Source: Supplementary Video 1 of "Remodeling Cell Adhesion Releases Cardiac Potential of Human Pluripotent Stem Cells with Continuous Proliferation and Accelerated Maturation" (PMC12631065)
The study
The authors differentiate human pluripotent stem cells in monolayer culture, on a platform commonly used to make heart muscle cells. They test whether detaching the cells and replating them on a new surface partway through affects which cell types they become, compared with cells left in the same well.

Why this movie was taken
It accompanies the basic description of the replating treatment. Cells were made into mesendoderm progenitors (WNT activator CHIR99021 on Day 0, low-dose insulin on Day 1), passaged on Day 2, then kept in DF basal medium without other inducers, and filmed on Day 8. The line is not named for the movie; the paper uses H1 human embryonic stem cells unless otherwise specified. Single greyscale transmitted-light view, probably phase contrast (the paper's method for unstained cells), with no fluorescent marker. 362 frames, 800 by 600 pixels; no clock or scale bar is visible in the frames supplied, and the frame interval, split ratio and magnification are not stated.

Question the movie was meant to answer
What do the replated cells look like and do on Day 8, and is it the same across the field and over time?

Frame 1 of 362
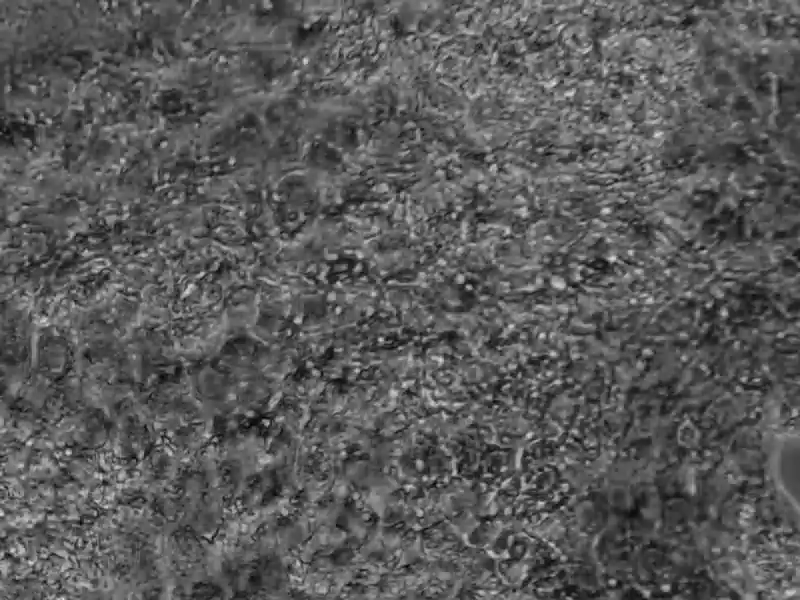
These are human pluripotent stem cell derivatives at Day 8, six days after they were detached and replated. CHIR99021 blocks GSK3, stabilising β-catenin and pushing pluripotent cells into mesendoderm, a progenitor state that can still give rise to mesoderm, including heart muscle, or endoderm. Passaging on Day 2 breaks the cells' contacts with each other and with their matrix just as those choices open, and resets local density and the signals neighbours exchange. With no further inducers added, fate should depend largely on signals the cells make themselves, and the study asks whether replating shifts that outcome.

The cells have recovered from passaging and now form a crowded, essentially confluent layer. It is not uniform: in the central region many cells look narrow and run roughly parallel, while elsewhere they are more granular and less ordered. Darker, blurred patches are probably thicker, piled-up tissue. Scattered bright round cells could be dividing, dying or loosely attached. A smooth-walled, rounded structure at one edge may be a fluid-filled vesicle, or simply a gap in the layer.

Shape alone does not identify these cells. In comparable cardiac monolayers, spontaneous beating begins around Days 7–10, so rhythmic shortening would be the informative sign; a still frame cannot show it.

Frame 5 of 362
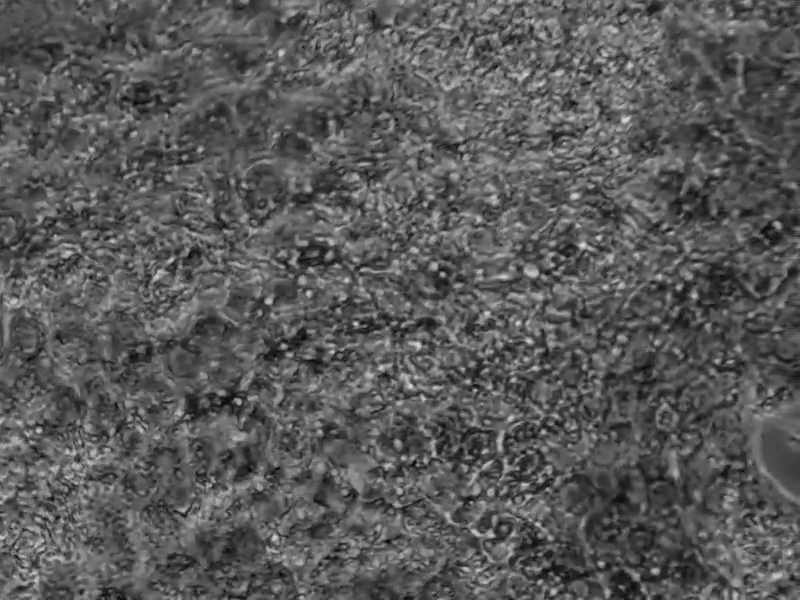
The layer is shortening, which suggests that cells within it are contracting. Over frames 1 to 4 every part of the view loses area, about 3% in the middle case, and by frame 5 some parts have begun to give it back. A shift of dish or camera would move cells without drawing them closer together. Most of the travel is shared: cells go away from the smooth-walled structure and upward, keeping their neighbours. But the lower-left cells rise about twice as far as the upper-left ones, so the tissue between them shortens by about 4%, and upper-left cells go nearly twice as far sideways as those at lower right.

Cardiomyocytes are the likely source, because actomyosin shortening passes through junctions and matrix to the whole sheet. Slow contraction by other cells could also draw a layer together, so one shortening without a repeat does not yet prove a heartbeat.

The motion brings more of the smooth-walled structure into view. Its continuous curved rim encloses an even interior without cell texture, which fits a fluid-filled cyst, such as an epithelium might form by pumping in ions and water, but a rounded gap in the layer remains possible.

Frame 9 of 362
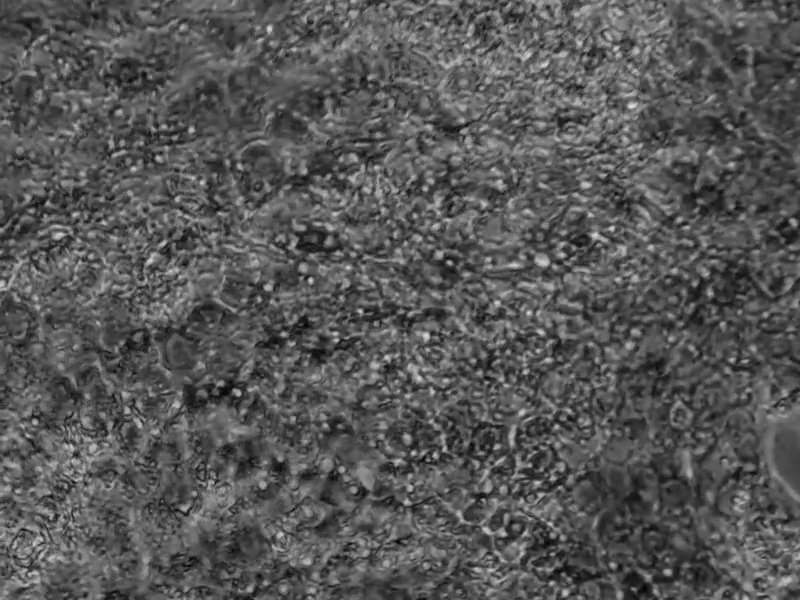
The layer is now relaxing after the shortening of the first frames: every part of the view regains area, typically about 8% between frames 5 and 9. Cells on the upper left still ride upward and away from the vesicle-like structure, those on the right already swing back toward it, and cells at the lower left barely move. Neighbouring regions therefore move apart, which a shift of camera or dish cannot do.

This fits contractile cells letting go while stretched junctions and matrix draw the sheet back toward its resting shape. In cardiomyocytes, relaxation follows when calcium is pumped back into the sarcoplasmic reticulum and crossbridges detach. The right side turns back about three frames before the upper left, so the sheet does not move as one; delayed activation and mechanical drag could both cause that lag. Individual cells keep their neighbours, so this is not migration. One shortening and re-lengthening looks like a beat, but a repeat is needed to establish a rhythm.

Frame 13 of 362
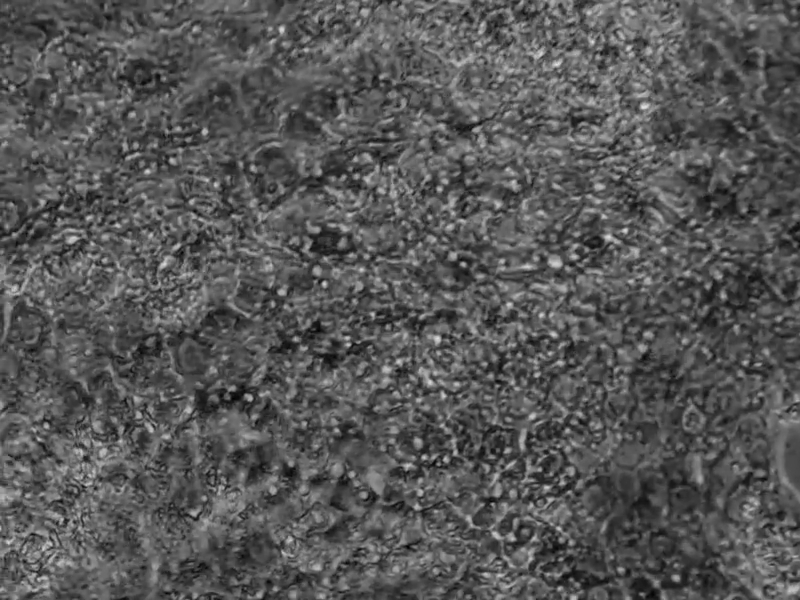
The layer is almost at rest in shape. Local area changes by only about 1% between frames 9 and 13, so the relaxation seen at frame 9 has nearly finished. Narrow cells, bright round cells and thick patches still glide toward the vesicle-like structure together, at a similar and fairly steady rate. That structure moves too, partly out of view, so it has not shrunk.

The glide continues the swing that began as the tissue let go, so the sheet is probably being carried back toward its starting place by the tissue around it. Uniform movement alone cannot rule out some drift of the dish. The lower-left cells also sink slightly, mainly in the last step, while those along the top stay nearly level; weak pulling from tissue outside the view would fit.

Cells keep their neighbours and outlines. For heart muscle this would be the quiet part of the cycle, when calcium is low and few crossbridges are attached, but without a calcium signal that remains an inference.

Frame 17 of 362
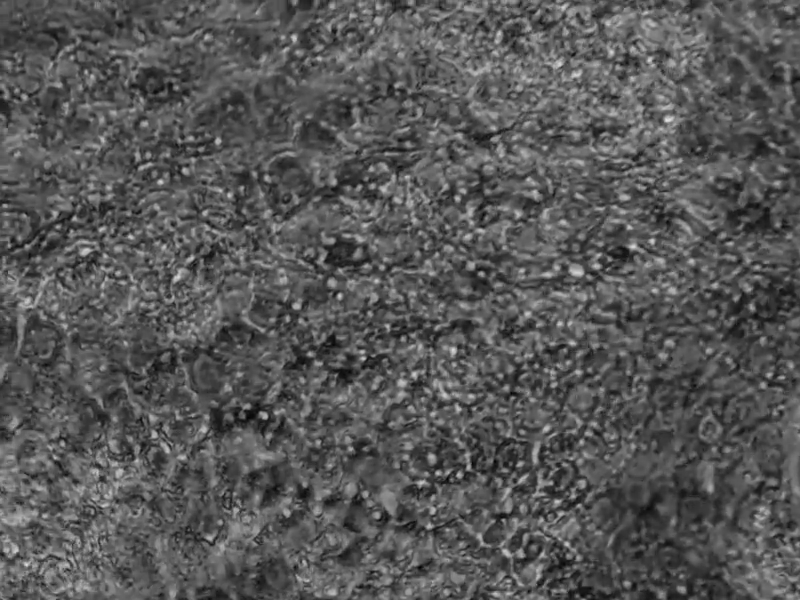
The layer is being stretched beyond its resting shape: every part of the view gains 2 to 5% in area between frames 13 and 17. All regions move down and toward the vesicle-like structure, which is now almost out of view. Cells in the lower middle sink roughly twice as far as those near the top, while cells on the right go furthest sideways. Lower-left tissue lengthens mainly up and down, and upper-right tissue mainly toward the vesicle side. Neighbouring regions separate without cells changing neighbours, which a rigid shift of dish or camera cannot do.

The downward motion starts slowly and is fastest in the last step, continuing the slight sinking of the lower-left cells. Because no part of the view shortens overall, the pull must come from outside it, probably from tissue below and to the vesicle side that has begun to contract first. Cardiomyocytes there are a plausible source, but contraction by other cells could do the same. If this is a beat, the tissue in view should shorten next.

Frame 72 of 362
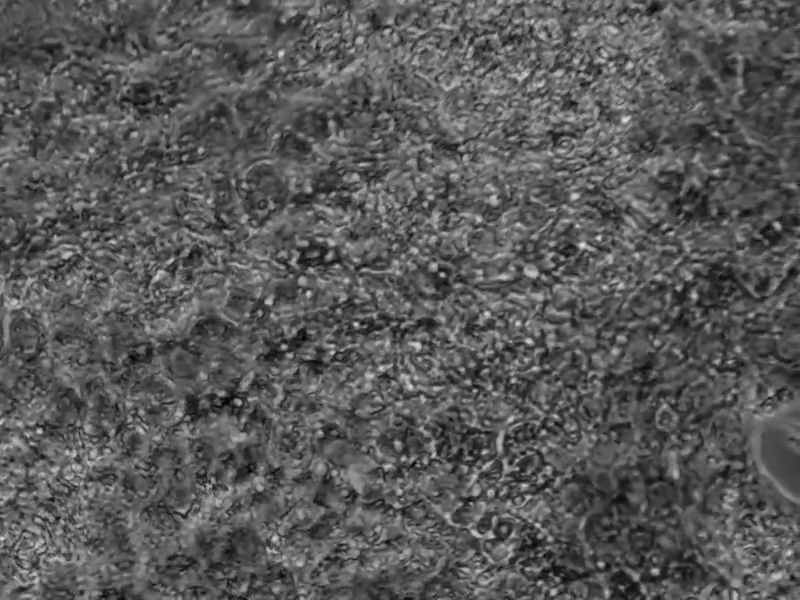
The layer is beating: it shortens and re-lengthens in a loop roughly every 16 frames, and frame 72 lies near a peak of contraction. Each cycle begins with cells dropping quickly as the sheet is stretched by about 3%. Every part of the view then loses roughly a tenth or more of its area within about four frames, while cells swing away from the vesicle-like structure and rise; it relaxes, nearly pauses, and drifts slowly back. The distance between the rounded structure at upper left and the dark cluster below it lengthens by about 4%, then falls by about a tenth.

Because the tissue shrinks everywhere and in both directions, the shortening is probably active across the view rather than recoil after a pull from outside. The rhythm strongly suggests cardiomyocytes, in which calcium pulses drive actomyosin shortening and gap junctions synchronise neighbours. Individual contracting cells cannot be picked out without a marker.

Cells keep their neighbours and the tissue pattern is unchanged. Standard protocols usually add a WNT inhibitor such as IWP2 to obtain heart muscle (PMC12124670); here, cell-made signals probably sufficed.

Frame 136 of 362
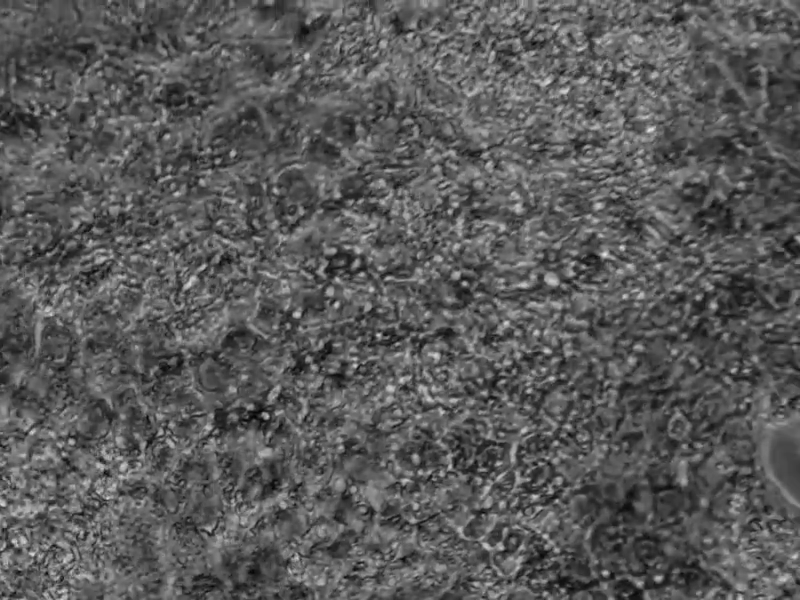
The tissue is still beating about four cycles later with a similar period, so its pacing has held. In cardiomyocytes, each beat needs a calcium release, crossbridge shortening, and calcium pumped back into the sarcoplasmic reticulum.

The phases of the beat now separate clearly. Cells drop quickly as the sheet is first stretched and then begins to shorten; they swing away from the vesicle-like structure and rise, over about four frames, through the peak of contraction and into relaxation. They then almost pause and creep back toward the vesicle. The pause is rest rather than held tension, because the tissue is at its full area then. At frame 136 the sheet is close to peak shortening, having lost about a tenth of its area in three frames.

During the rise the dark cluster moves before the rounded structure above it, so the tissue between them is shortest then and re-lengthens afterwards. Lower tissue therefore leads upper tissue slightly, although where the beat starts is unclear.

The same landmarks and cell arrangement persist. Shortening in every part of the view implies widespread contractile cells, but non-muscle cells could be squeezed along with them, so not every cell need be a cardiomyocyte.

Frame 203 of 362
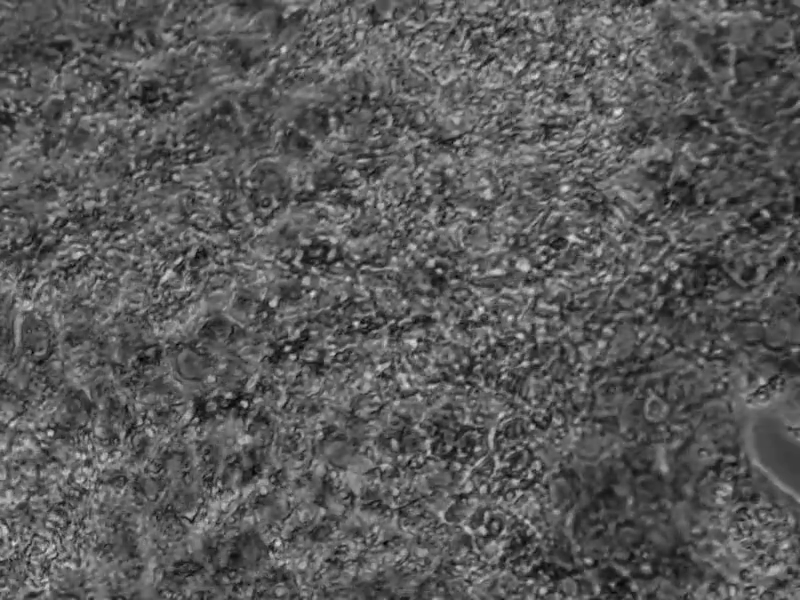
The beat has changed form while its pace has held near 16 frames. Up to the beat near frame 137, lower tissue shortened slightly before upper tissue, and the sheet was stretched by up to 3% first. From the next beat, near frame 152, the upper and vesicle-side tissue shortens one to two frames before the lower and far-side tissue, the first stretch adds almost no area, and the loss of area deepens from about 13 to 16%. A new activation route or pacemaker site is the likeliest cause; in other heart-cell sheets, pacing from a different site redirects the motion (PMC7511828). No calcium or voltage signal tests that here.

In this beat the sheet drifts toward the vesicle-like structure over about twelve frames, then shortens within about four in both directions, so the quick return is probably active. At frame 203 it has just begun to relax. Upper-left cells travel sideways nearly as far as those beside the vesicle but two to three frames later, which stretches the tissue between them; lower-left cells move sideways only about a third as far.

The sideways swing now begins before the drop. Cells keep their neighbours, so the change is in activation or pulling, not rearrangement.

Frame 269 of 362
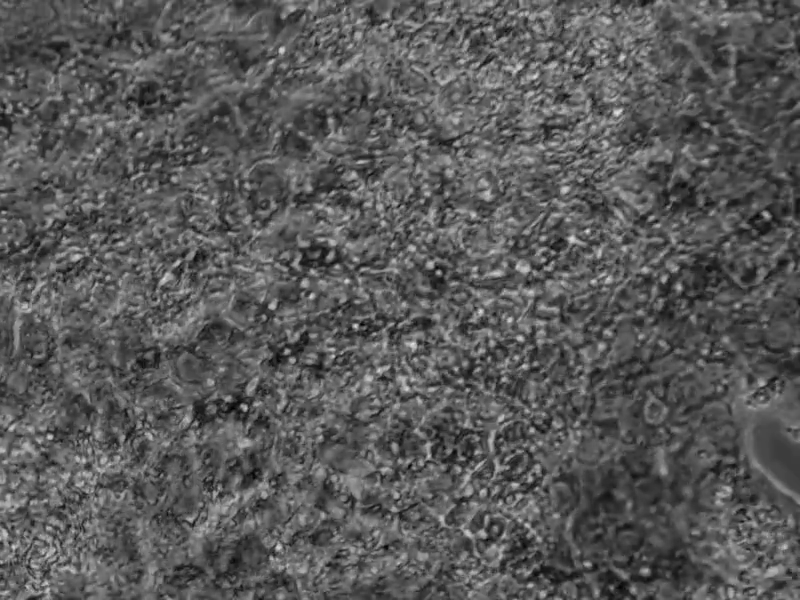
The tissue is still beating four cycles later with the same period of about 16 frames, and cells and thick patches return to nearly the same places. Repeated strain has not visibly rearranged the layer, so its junctions and matrix attachments appear to be holding.

This beat repeats the frame 203 sequence: a drift of about twelve frames toward the vesicle-like structure, then a return within about four, starting sideways before the cells drop. Upper and vesicle-side tissue again shortens first.

Two kinds of strain now separate. Late in the drift, upper-right tissue lengthens toward the vesicle by about 5% and narrows across that direction by about as much, so its area barely changes; that is how passive tissue deforms when pulled. In the return, every part of the view instead shrinks in both directions, losing about 15% of its area within three frames. Recoil would have let the narrowed cells widen again, so the return is probably active contraction. Upper-right cells line up with the pull before the return and lie obliquely at frame 269, just after peak shortening, when the tissue is starting to re-lengthen.

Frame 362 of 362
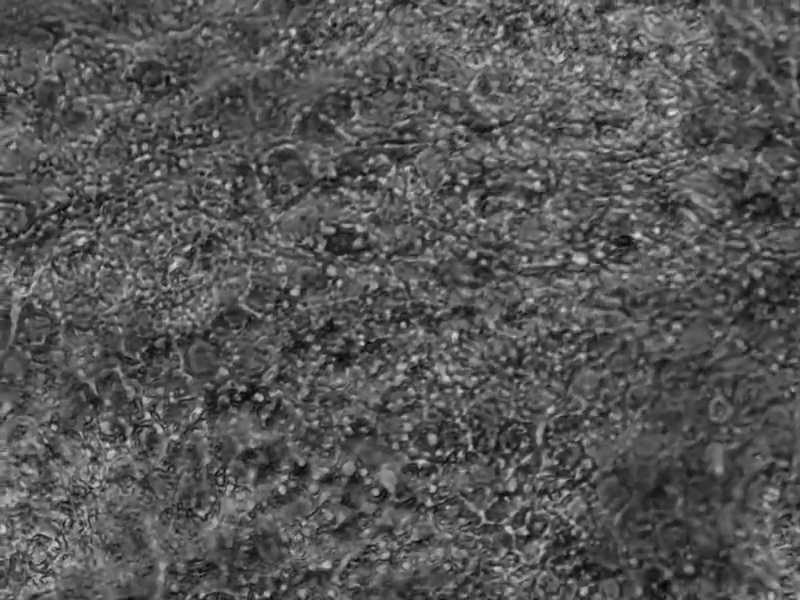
The movie ends just before a contraction, with the tissue relaxed and being pulled. Its last contraction peaked near frame 350 and it regained its full area by about frame 357. Since then the upper-right tissue has lengthened toward the vesicle-like structure by about 5% and narrowed by as much, with almost no change in area, as in the stretch before the frame 269 contraction. Nearly all regions still move toward the vesicle in the last two frames, so the next contraction is not seen.

Frame 269 lay just after peak shortening, so the comparison is between contracted and extended tissue. Cells at the far left lie almost where they did sideways, while those beside the vesicle lie much closer to it, so the view is about a tenth longer in that direction and the vesicle is almost out of sight. Upper-right cells that were oblique at frame 269 are now narrow and in line with the pull. They take this alignment before each contraction and lose it during the beat, so the narrow, parallel look partly reflects beat phase rather than fixed architecture.

The same landmarks persist, so nothing suggests lasting remodelling. Across the movie the replated culture beats like heart muscle, but without a marker neither the proportion of cardiomyocytes nor replating's effect can be judged.

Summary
Cells replated as mesendoderm on Day 2 have formed a dense, connected layer that beats by Day 8. In cardiomyocytes, calcium pulses trigger actomyosin shortening, gap junctions synchronise neighbours, and adhesions pass force into the surrounding tissue. Every part of the view shrinks in both directions at each beat, almost together, so contractile cells are probably spread across it rather than pulling only from outside. Non-muscle cells among them may be squeezed passively.

The movie opens during a contraction, relaxes by frames 9–13, and is clearly rhythmic by frame 72. It contains about 22 contractions, one every 16 to 17 frames, without an evident missed beat. Each shortening takes about three to four frames and relaxation somewhat longer. The real rate is unknown because the frame interval is not given, and about one source frame in six seems to be missing, so fast steps are approximate.

The form of the beat changes between the contractions near frames 137 and 152. In the early beats lower tissue shortens slightly first, after a stretch of up to 3%, and area falls by about 13%. Afterwards upper and vesicle-side tissue shortens one to two frames before the rest, the stretch before it narrows the tissue with almost no gain in area, and area falls by about 16%. The movie ends in that stretch, with cell arrangement preserved.

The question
The movie answers partly. The replated cells make a confluent, beating layer of mixed granular, narrow and piled-up regions with scattered round cells (frame 1). Behaviour is not uniform: at frames 203 and 269 upper-left cells travel sideways almost as far as those beside the vesicle-like structure but two to three frames later, while lower-left cells move sideways only about a third as far. Over time, the period and tissue pattern persist, but the order and depth of contraction change after frame 137. Beating strongly suggests cardiomyocytes, which is what the authors' legend calls them, but their number and the other cell types remain unknown. The companion movie, with IWP2 added, also beats but was also replated, so neither shows what replating changed.

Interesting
1. The order of contraction changes within one beat while the period holds. A join between clips or a nudge to the dish is unlikely: cells can be followed without a jump, and moving the dish cannot alter how neighbouring tissue strains for 13 later beats. Activation may have taken another path, or a second pacemaker site with a similar rate may have taken over; in other heart-cell sheets motion direction depends on the paced site (PMC7511828). I am fairly sure of the change and unsure of its cause. Calcium or voltage imaging over longer recordings would test this.

2. Upper-right cells narrow and line up with the pull before each contraction, then turn oblique during it (frames 265, 269 and 362). This is momentary, reversible deformation. Whether thousands of such pulls would orient cells lastingly is a guess; blocking contraction with blebbistatin and comparing alignment, then mapping strain against troponin staining, would test it.

3. The smooth-walled structure may be an epithelial cyst, perhaps endodermal, beside beating tissue. Confidence is low, since a gap could look similar. Optical sections with EPCAM, FOXA2 and SOX17 staining would test this.

